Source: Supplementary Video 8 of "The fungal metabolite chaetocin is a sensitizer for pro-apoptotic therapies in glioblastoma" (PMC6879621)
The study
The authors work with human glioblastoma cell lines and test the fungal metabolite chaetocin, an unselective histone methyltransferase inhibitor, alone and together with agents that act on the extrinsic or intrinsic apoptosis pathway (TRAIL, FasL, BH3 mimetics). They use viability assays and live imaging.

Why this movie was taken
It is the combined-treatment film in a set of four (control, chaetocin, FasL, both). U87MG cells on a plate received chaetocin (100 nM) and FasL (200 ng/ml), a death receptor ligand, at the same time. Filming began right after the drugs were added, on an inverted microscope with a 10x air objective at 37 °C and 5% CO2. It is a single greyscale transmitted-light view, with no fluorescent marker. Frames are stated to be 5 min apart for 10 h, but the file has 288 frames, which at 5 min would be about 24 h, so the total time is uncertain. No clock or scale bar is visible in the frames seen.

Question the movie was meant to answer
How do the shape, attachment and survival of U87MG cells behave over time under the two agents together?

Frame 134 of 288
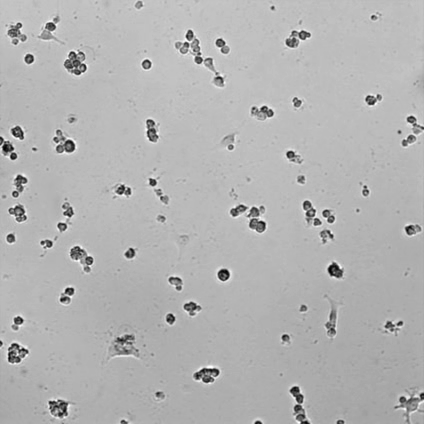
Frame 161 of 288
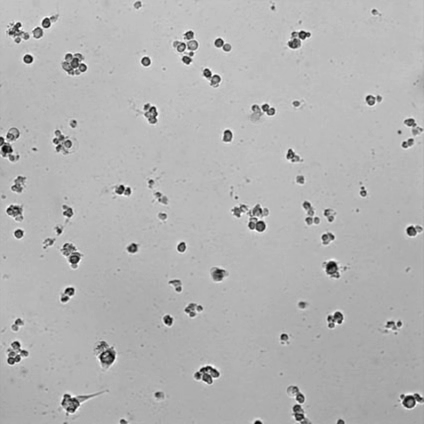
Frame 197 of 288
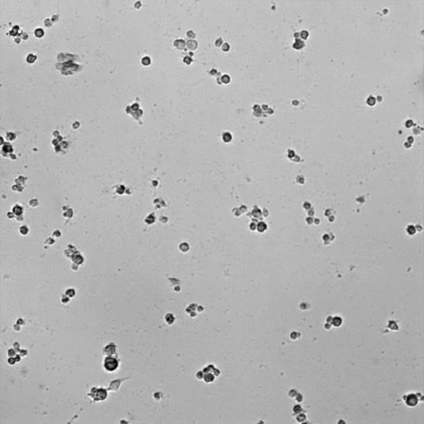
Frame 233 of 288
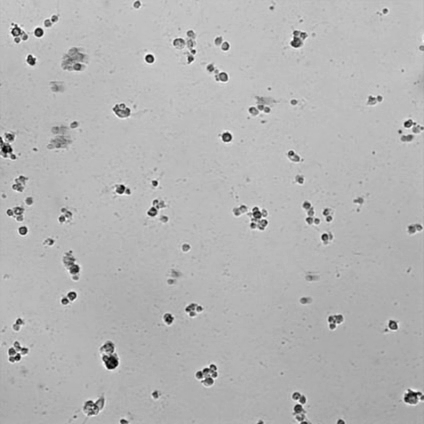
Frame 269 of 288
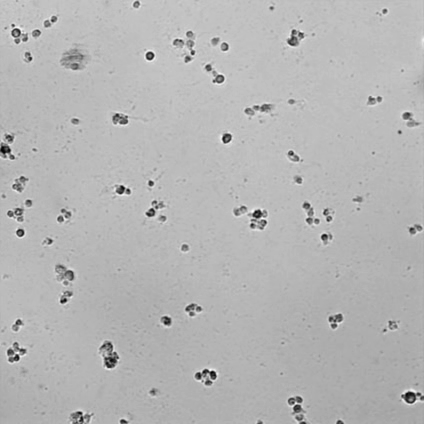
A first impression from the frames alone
A corpse-like cluster grows a long process, moves and drags rounded bodies with it. The cluster looks dead for about 100 frames. It then has a long process at frame 123, has lost most of it by 132, and extends it again at 148-181. By 197-214 a tapered body sits in the process, and the whole cluster has shifted along that direction before moving back toward the field edge by 246-269. Repeated extension with displacement is hard to explain by drift, so at least one cell probably keeps ATP, actin and adhesion long after its neighbours broke up. It may be a survivor hidden under corpses, a cell that crawled in, or a cell recovering from a death-like state. Its attached bodies may be passive cargo or material being engulfed.

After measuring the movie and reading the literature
Living tumour cell tows a clump of corpses
In a dish of dying brain-tumour cells, one clump that looked dead moved because a small living cell was attached to it; another living cell had walked into that clump much earlier or was the same one, and nothing shows a dead cell coming back to life.

The question was whether a corpse-like clump at the lower left of the chaetocin plus FasL film came to life, grew a process and moved. No death, membrane or nuclear marker exists, and the lower side of the clump is cut off by the frame, so identity and cause cannot be fully tested. The movement itself is real.

A spread cell at the edge collapses between frames 4 and 6. A separate tapered cell, alive from frame 1, joins it at 30-40, extends and withdraws a process at 42-54 and rounds up against it at 56-59. So the clump was not simply dead for 100 frames. At 94-102 a fibre lies along the image edge and the clump shifts up into view. A fine process appears on the right at about 102-105, lengthens to 131, collapses at 131-133 and regrows from about 137.

The core moves about 36 px towards the process between 148 and 184, then returns. A fixed dirt spot stays within 0.9 px. Most other clusters hardly move (median 3.25 px). Against my reading, 2 of the 4 distinct clumps that move over 20 px in this film show no process and seem to drift or wobble. Distance alone therefore proves nothing. What marks this clump is the changing process and, at 190-205, a separate small spindle cell joined by a thin neck to the corpse ball. This largely meets the first reader's own refuting condition: the process belongs to a distinct living cell.

Which cell pulls is open. The early visitor may have re-spread, or another cell may have come from below the frame. The second is slightly favoured, because dark material persists on the visitor's side while the process leaves the other (weak). Recovery from apoptosis is not shown.

Living cells moving with attached dead bodies are seen in two other films: 4 of the 9 furthest movers in FasL alone and 3 of 9 in chaetocin plus ABT263, scored by eye and unblinded (also). It is therefore not specific to the combination. Movement counts are no lower in control and chaetocin films, so no drug effect is claimed.

The paper reports apoptosis and falling cell number; I found no mention of this. Dragging of corpses by glial cells is documented for astrocytes. I judge this an ordinary event: one late survivor stuck to dead siblings. A practical point, inferred from one case: a dark clump in a still may hide a living cell.

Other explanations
1. Visitor recovering from a death-like state (anastasis): about 5%. For: it rounds at 56-59 and a small protrusion appears at 92-96. Against: no apoptosis is shown in it, dark material remains where it rounded, and it cannot be followed through 57-102.
2. The cell that collapsed at frame 6 recovering: about 2%. Against: it blebbed apart, and a living cell is seen to enter.
3. Flow or loosening from the dish: about 7%. For: 2 of 4 distinct clumps moving over 20 px here show no process. Against, for this clump: motion follows a changing process, a separate attached cell is visible, and the fixed spot does not move.
4. Passive recoil of a retraction fibre: about 3%. Against: the process regrows and carries a body.
5. Engulfment as the cause of attachment: untested; adhesion alone would suffice.

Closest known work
Nearest paper opened: PMC3312890 (passages). In time-lapse, astrocyte processes stick to dead cells and drag them to the cell body, with engulfment shown by electron and confocal microscopy; 21 of 26 neurons touching loose corpses died. Same: a living glial cell adheres to corpses and moves them. Differs: astrocytes stay put and gather; here a drug-treated tumour cell shifts with the clump, and uptake is not shown. What is left as new is only the setting: glioblastoma cells and their dead siblings under death ligand.
Not opened, search abstracts only: PMC6695441 (non-professional phagocytosis, described in cancer cells for decades; uptake, not towing); PMC4461398 (fractional killing by TRAIL, so survivors are expected); PMC6170572 (anastasis review); PMC4908414 (cleaved Fas ligand and motility).

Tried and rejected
A patch-shift measure on a debris box gave a false 10 px jump because the cluster overlapped it; replaced by an isolated spot. The first core track jumped to the neighbouring corpse; redone with a limit at y=384. Ridge-based tip length undercounts the process and is not used. Moving-track counts over 20 px were 5 of 48 here, 13 of 54 FasL, 9 of 45 chaetocin+ABT263, 11 of 33 control and 15 of 36 chaetocin: controls are not lower, because the tracker follows living round cells, so these counts give no support for a drug effect. Large displacement as proof of pulling was rejected after viewing the movers.

